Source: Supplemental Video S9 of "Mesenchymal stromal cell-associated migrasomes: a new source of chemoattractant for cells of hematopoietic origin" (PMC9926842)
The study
The authors culture primary human mesenchymal stromal cells (MSCs) from bone marrow of healthy donors and study their migrasomes, which are rounded, vesicle-containing structures (up to about 3 µm in published descriptions) on retraction fibers, the thin membrane threads left when a cell migrates or pulls back its edge. Fibers and migrasomes together are called the migrasome network. They ask whether it matters to blood-lineage cells.

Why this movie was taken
It belongs to the co-culture experiments. MSCs were grown sub-confluent on fibronectin-coated glass for 24 h, then KG-1a cells (a human CD34+ acute myelogenous leukemia line) were added. No drug is mentioned for this movie. Single panel, live phase contrast, no fluorescent marker. The clock at top right gives elapsed minutes, 0 to 185, over 38 frames, so about 5 min per frame (the general methods state 15 min). Scale bar 50 µm.

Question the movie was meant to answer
How do KG-1a cells move and behave in relation to the MSCs, the migrasome network and the free surface?

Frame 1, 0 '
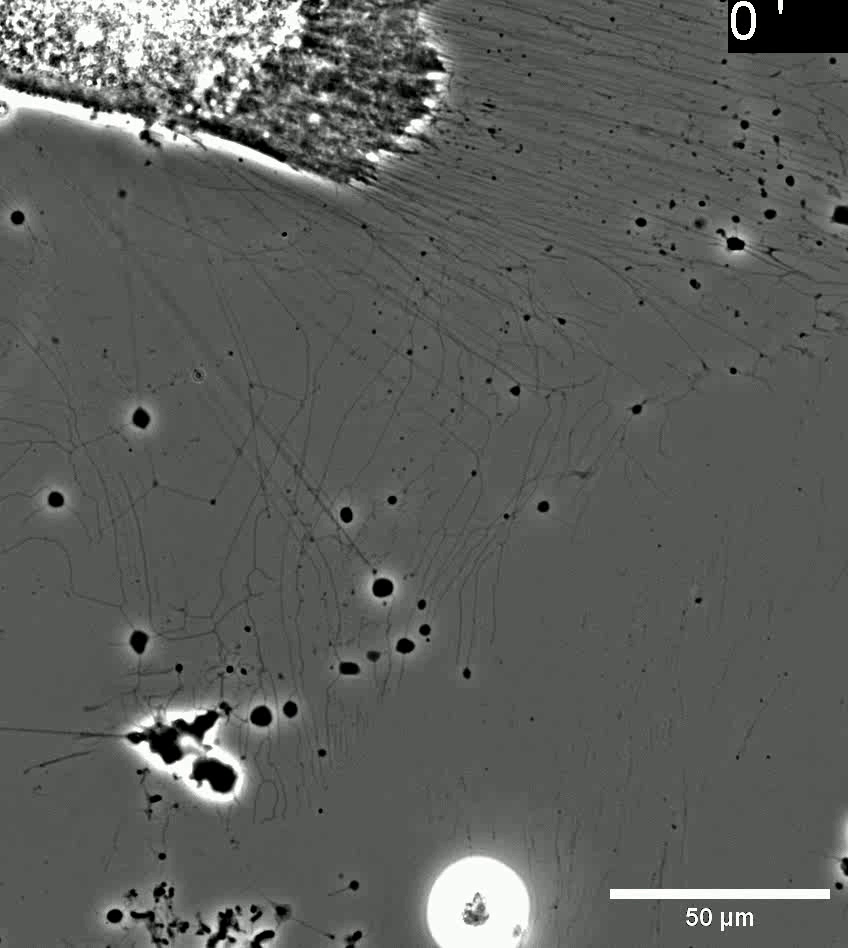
The system is a mesenchymal stromal cell (MSC) together with the membrane it has left on fibronectin, now shared with leukemic KG-1a cells. As an MSC withdraws an edge, adhesions that stay bound to the substrate draw the membrane into retraction fibers. In other cells, migrasomes swell along these fibers or at their branch points, where tetraspanin- and cholesterol-rich membrane and integrins gather. The network may then give a passing blood-lineage cell something to grip or take up, and the co-culture tests whether KG-1a cells treat it differently from the MSC body or the bare surface.

The MSC has evidently already pulled back: its granular body ends in a serrated margin from which dozens of nearly parallel fibers run outward, still anchored. Farther away, older-looking fibers bend and branch, and dark, rounded bodies sit on them, often at junctions. The smaller ones fit migrasomes; the largest, about 4–5 µm across, exceed the usual range and could be swollen migrasomes or cell fragments.

The round, strongly refractile cell at the network's lower border is probably a KG-1a cell, thick and barely spread. The lumpy, phase-dense body tethered by a long fiber is less certain, perhaps an MSC remnant. One frame cannot show whether either is moving.

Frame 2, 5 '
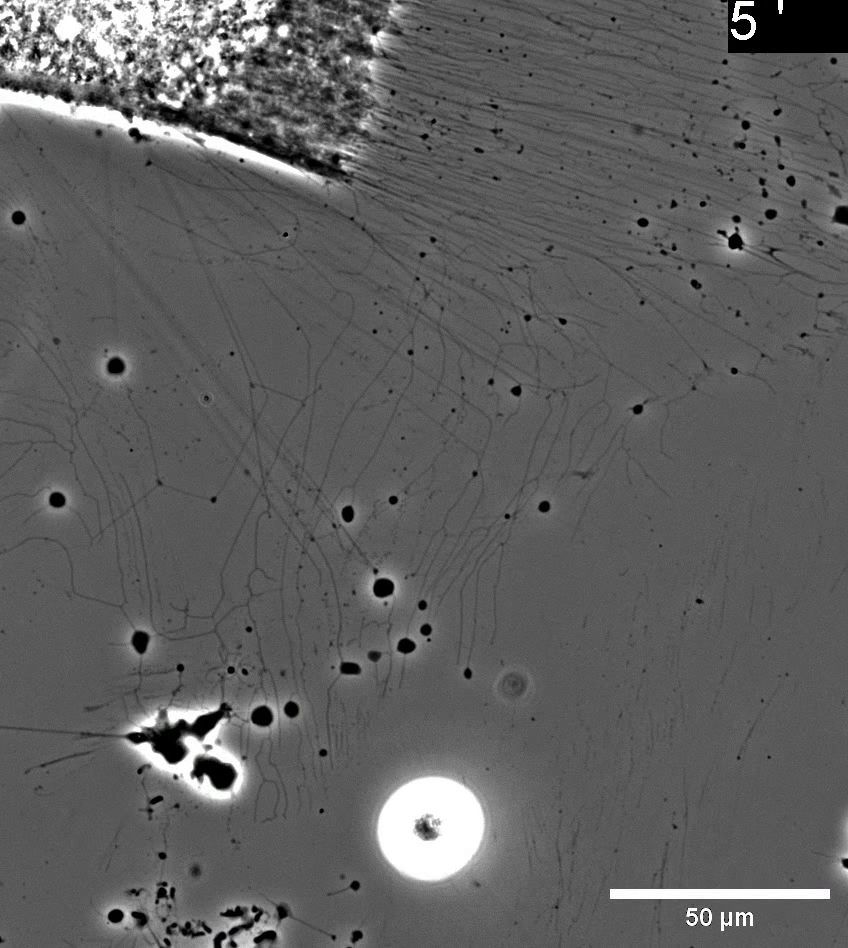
The MSC is still retracting, so the network is being made as we watch. Its serrated edge has withdrawn roughly 13 µm in 5 min, and parallel fibers now cross the ground it gave up. Actomyosin contraction probably pulls the cell body in while integrin adhesions on fibronectin hold the fiber ends. Small dark bodies dot this fresh stretch, but they could be early migrasomes or membrane scraps.

The presumed KG-1a cell has moved about 21 µm toward the distal fiber ends without visibly touching the dense network. It stayed round, with no clear leading edge or uropod, so loose rolling or drift explains the shift as well as active crawling does.

One large body at a fiber junction shifted about 13 µm toward the MSC and its attached fiber now runs at a new angle, while its neighbours stayed put. An anchor probably gave way, letting a fiber under tension recoil.

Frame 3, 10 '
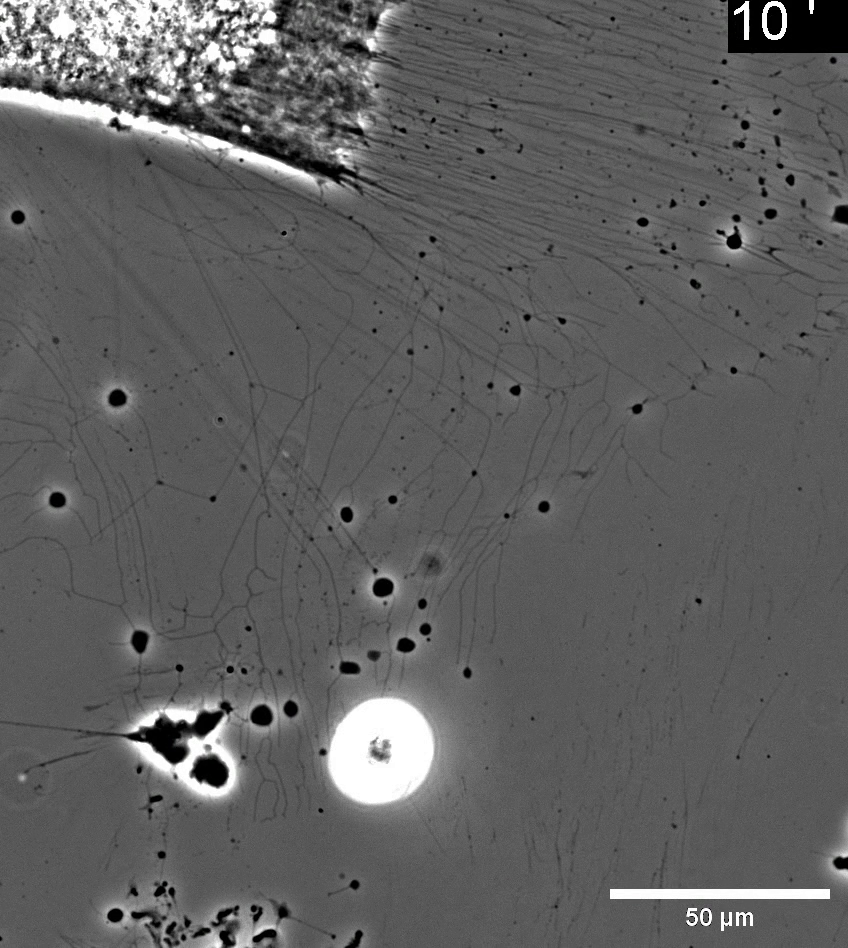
The presumed KG-1a cell has now reached the network, moving another 21 µm or so to the distal fiber ends. Two similar steps in a row, about 4 µm/min, suit the rapid, weakly adhesive crawling known in blood-lineage cells. Still, the cell stays round with no visible front or uropod, and out-of-focus particles are moving in the medium, so drift remains possible. Its halo hides whether membrane touches fiber; neighbouring anchored bodies have not moved, so it is not visibly dragging them. Faint threads behind it lie where it sat before, so they may simply have been uncovered.

The MSC has nearly stopped retracting: its serrated edge barely moved, and the fibers remain attached. Retraction therefore looks episodic, probably with contraction pausing against adhesions that still hold.

The large body that had jumped toward the MSC has swung back by about 7 µm, and its fiber hangs at yet another angle. This reversal suggests a body swinging on a loose tether rather than a simple recoil.

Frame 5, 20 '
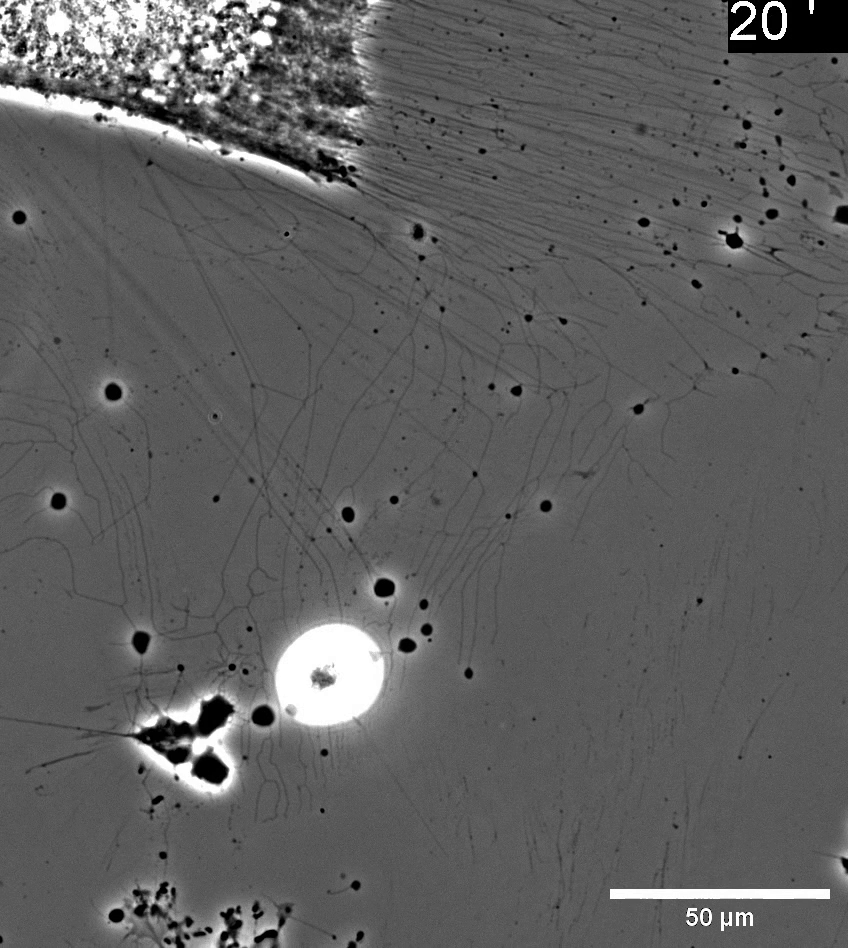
The presumed KG-1a cell has moved onto the migrasome network, covering fiber ends and rounded bodies and advancing about 8 µm, then 12 µm. This is roughly half its earlier speed, so adhesion to the network may be slowing it, though one cell's varying pace is weak evidence. Its slightly oval outline fits active deformation, but no clear leading edge or uropod excludes rolling.

One small body disappeared beneath the cell at 15 min and is exposed again behind it at 20 min, in the same place. The cell therefore passed over this body without dislodging or removing it. Two others show faintly through its bright margin, which cannot distinguish contact from uptake.

The lumpy body extended a ragged lobe, now enlarged. That makes a live cell or contractile fragment more likely than the inert MSC remnant suggested earlier.

The MSC edge withdrew only about 4 µm. Left of the cell's path, one fiber branch lost its side link and its junction shifted, probably as tension released.

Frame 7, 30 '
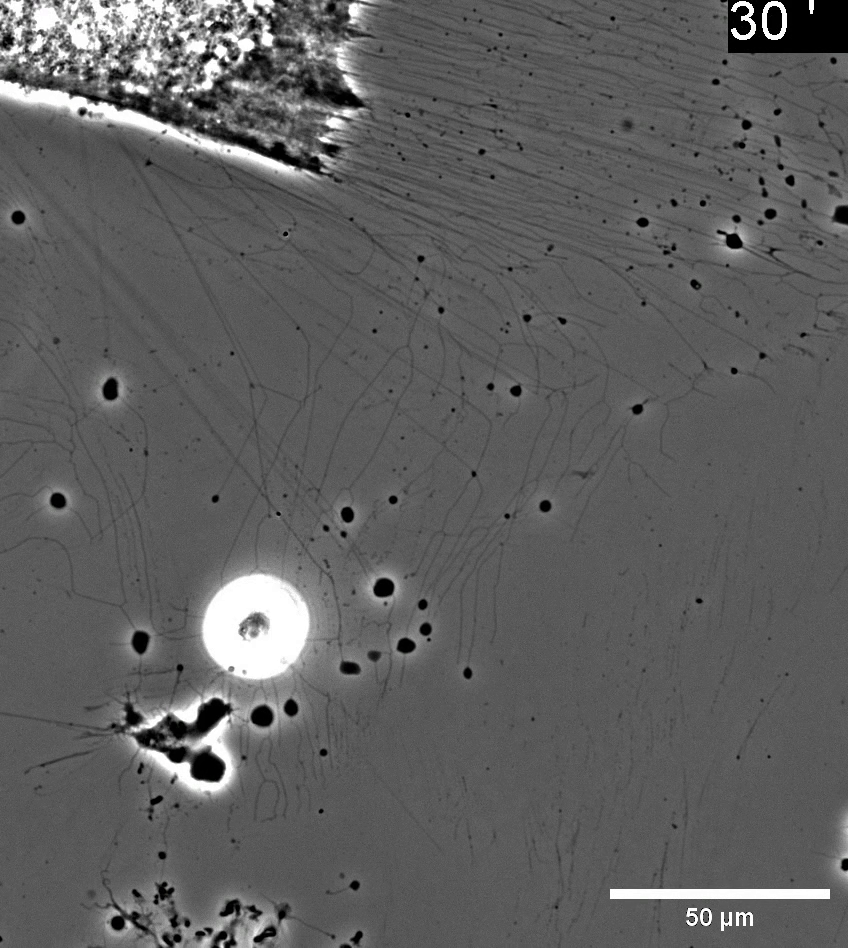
The presumed KG-1a cell is still travelling over the migrasome network and has now turned toward the MSC, moving about 8 µm along the fiber ends and then about 14 µm obliquely up the branching fibers. The turn and renewed speed argue against steady drift and weaken my suggestion that the network slows it. It remains round, so active crawling is still not proven.

The network may already be responding. At 25 min a long, suspended fiber that meets the cell's margin became sharper and took a slightly different course, and a tiny refractile bead jumped about 26 µm to lie on it, nearer the cell. The cell may have pulled that fiber taut. However, the bead had also moved 5–6 µm per 5 min at 0–10 min, before the cell was near, so it can slide or drift without it.

The two bodies seen through the cell's margin at 20 min are now uncovered beside the fibers, so it did not take them up whole. Transfer of smaller material would not be visible here.

The MSC's lower corner withdrew roughly 8 µm, leaving fiber-tethered spikes between concave arcs, as contraction against local adhesions would. The rounded body beside this corner at 20 and 25 min was absent at 15 min and is gone again, so it was more likely a particle drifting past than part of the network.

The lumpy body pushed out a ragged lobe and partly withdrew it, supporting contractile activity.

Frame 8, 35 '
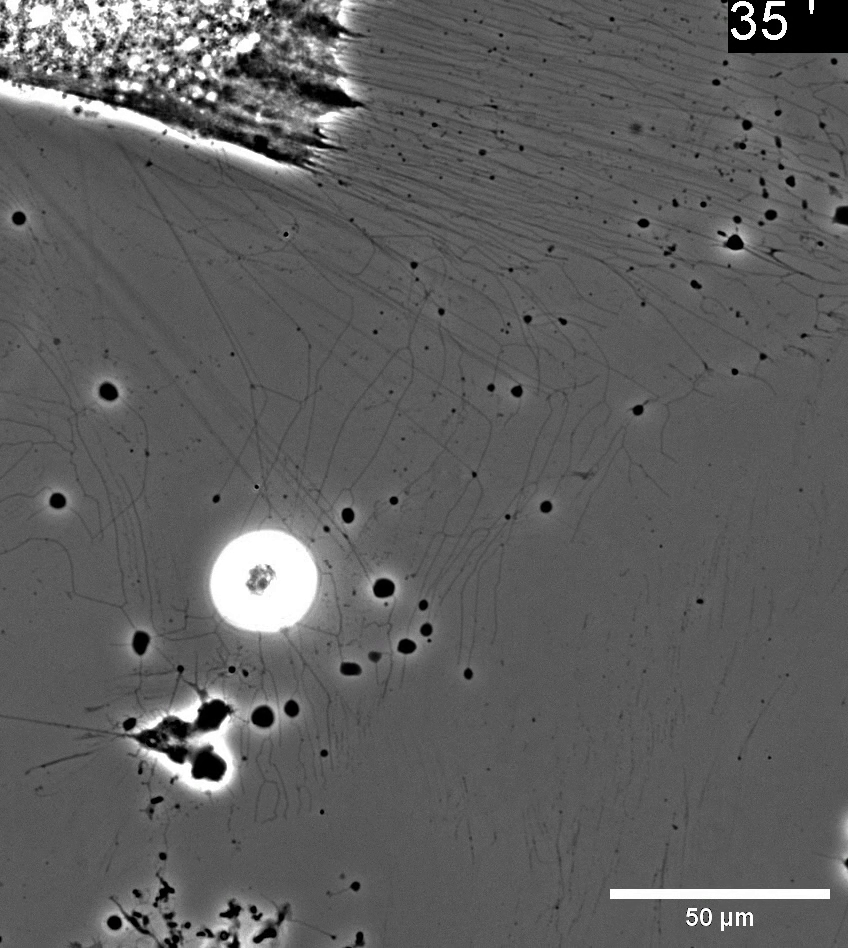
The presumed KG-1a cell has travelled about 10 µm farther up the fibers toward the MSC and now appears to pull on the network. A kinked fiber beside it still bends at the same point. Its upper segment, which ran obliquely toward the MSC, now runs almost straight into the cell's margin. The cell may have gripped and deflected the fiber, or the fiber may have snapped; the halo hides any attachment. The tiny bead on that segment moved about 8 µm toward the MSC, but it has slid before without the cell beside it, so it says little about which.

The two small bodies seen through the cell's trailing margin are uncovered in place, so most of the network again survives its passage intact.

The lumpy body rounded up a spiky lobe and extended a tapered process of several micrometres toward a small body, which strengthens the case for live, contractile cytoplasm. The MSC's lower corner withdrew only about 4 µm, with its spikes still tethered.

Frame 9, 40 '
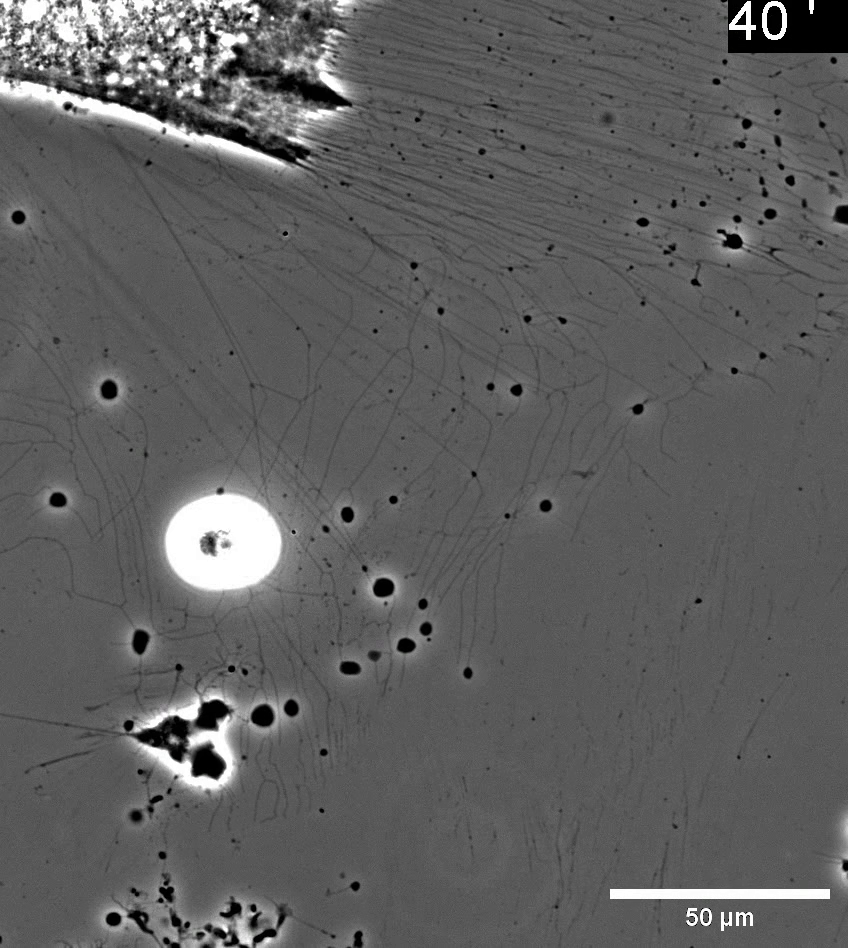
The presumed KG-1a cell continues up the network, moving about 13 µm toward the MSC's side of the field while becoming oval. Bodies it leaves or skirts remain in place, so it still does little lasting damage. The change in shape fits active deformation, but its long axis lies oblique to its path and no leading edge or uropod shows, so crawling remains likely rather than proven.

As the cell moved off, the kinked fiber's upper segment runs obliquely again, joined to the same bend. The fiber was therefore probably deflected elastically and released, making the snapping I proposed less likely. The tiny bead has moved about 13 µm in the opposite direction to its last step, again wandering independently. A small body now touching the cell's advancing margin has shifted only about 2 µm, perhaps nudged.

The lumpy body withdrew most of its tapered process within 5 min, as live, contractile cytoplasm would. The MSC's spikes retreated about 3 µm with their fibers still anchored, so slow retraction continues.

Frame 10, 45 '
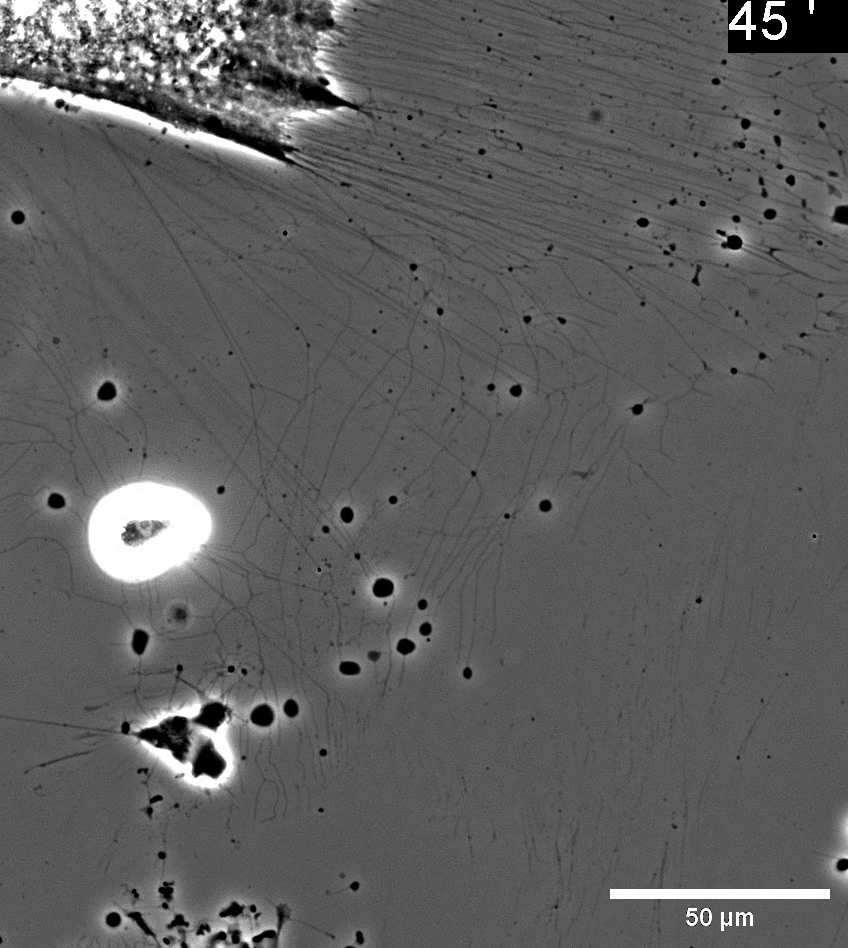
The presumed KG-1a cell is now probably crawling with a defined front and rear. It has turned across the fibers, moving about 17 µm (3.4 µm/min) roughly parallel to the MSC border. Its outline is broad ahead and tapers to a point behind, in line with travel, as expected if actomyosin squeezes the rear forward. This is the best evidence so far against rolling or passive drift, although no lamella or mature uropod is distinct.

Several thin threads fan out from that trailing point. At least one continues into a network fiber that was there before the cell arrived; that fiber ran straight and now bends sharply toward the cell's rear. Rear adhesions are therefore probably dragging the network, though the cell's own retraction fibers may be mixed in. Crawling KG-1a cells in a companion co-culture movie trail similar fans of threads.

The small body at the cell's margin keeps its shift of about 2 µm now that the cell has moved off, so the cell probably did displace it slightly.

The MSC's lower corner withdrew about 4 µm while the spike above it stayed extended, deepening the arc between them. The lumpy body again extends a thin process of several micrometres to the neighbouring small body, so its probing is repeated.

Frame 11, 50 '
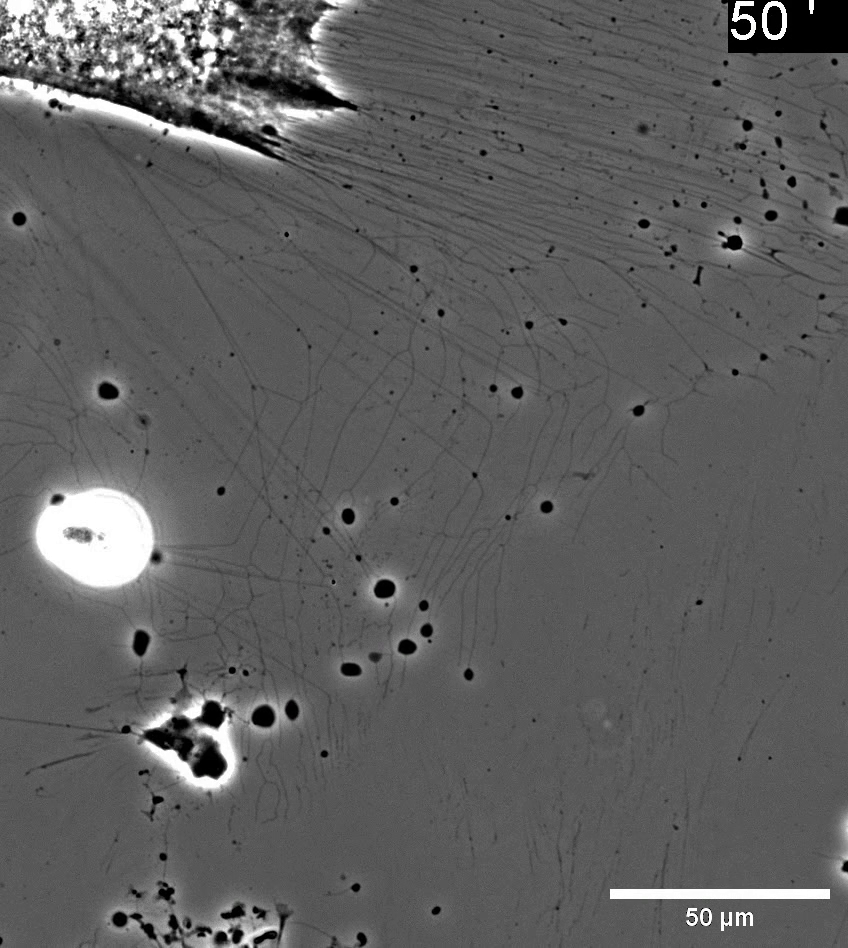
The presumed KG-1a cell keeps travelling parallel to the MSC border, by about 12 µm (2.5 µm/min), but it is rounder and its pointed rear is gone. The tail at 45 min has probably been pulled in, so its front-rear polarity looks transient.

Straight threads now converge on the rear across the ground it just left. One kinks about 15 µm behind the cell, and this kink has barely moved while the span to the cell lengthened. The kink lies on a network fiber that was already there before the cell crossed, so cell and network are joined at that point. The growing span may be stretched fiber or a tether drawn out from the cell's rear. A blurred body beside the rear may be tethered debris, an uncovered body or a floating particle.

The cell's leading margin now overlaps a large rounded body without displacing it.

The MSC's lower corner withdrew another 3–4 µm with its fibers anchored. The lumpy body's process has become shorter and more upright, and the small body at its tip is now angular, as if pulled, suggesting attachment.

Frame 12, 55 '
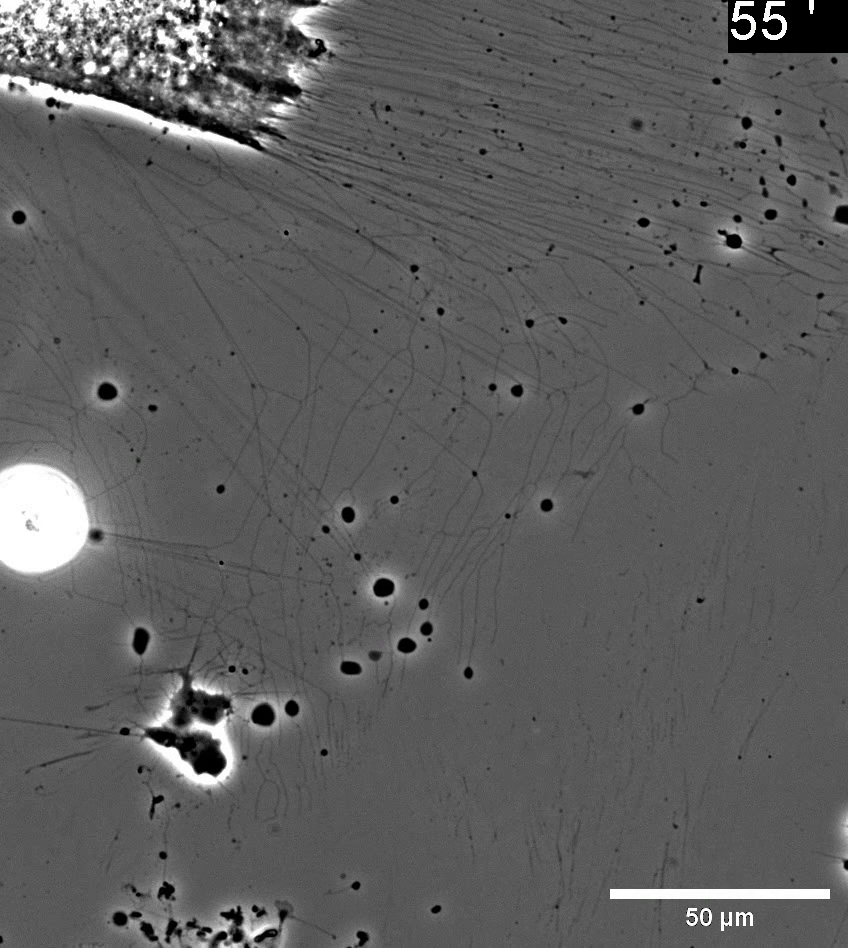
The presumed KG-1a cell keeps moving across the network, about 15 µm (3 µm/min), and it is now clearly towing something. The blurred body at its rear has kept pace, which rules out my uncovered or freely floating alternatives; its blur suggests it is held above the substrate. Threads converge on it, and the kinked network fiber has bent about 6 µm farther toward the cell while its far limb remains anchored. The cell is therefore probably pulling the network, though tethers of its own may be mixed in. The tiny bead slid about 26 µm cellward along these threads. The cell is almost circular, so traction does not require a persistent uropod shape.

Another small body, blurred and out of focus at 50 min, has come to rest sharply in focus among the fibers on the MSC side of the cell. It probably settled from the medium, so not every body on the network need have formed there.

The MSC's long upper spike collapsed by about 12 µm, probably as adhesions released, leaving its fibers behind.

The lumpy body broadened its upper lobe and joined the small angular body through a thick process, supporting the proposed attachment.

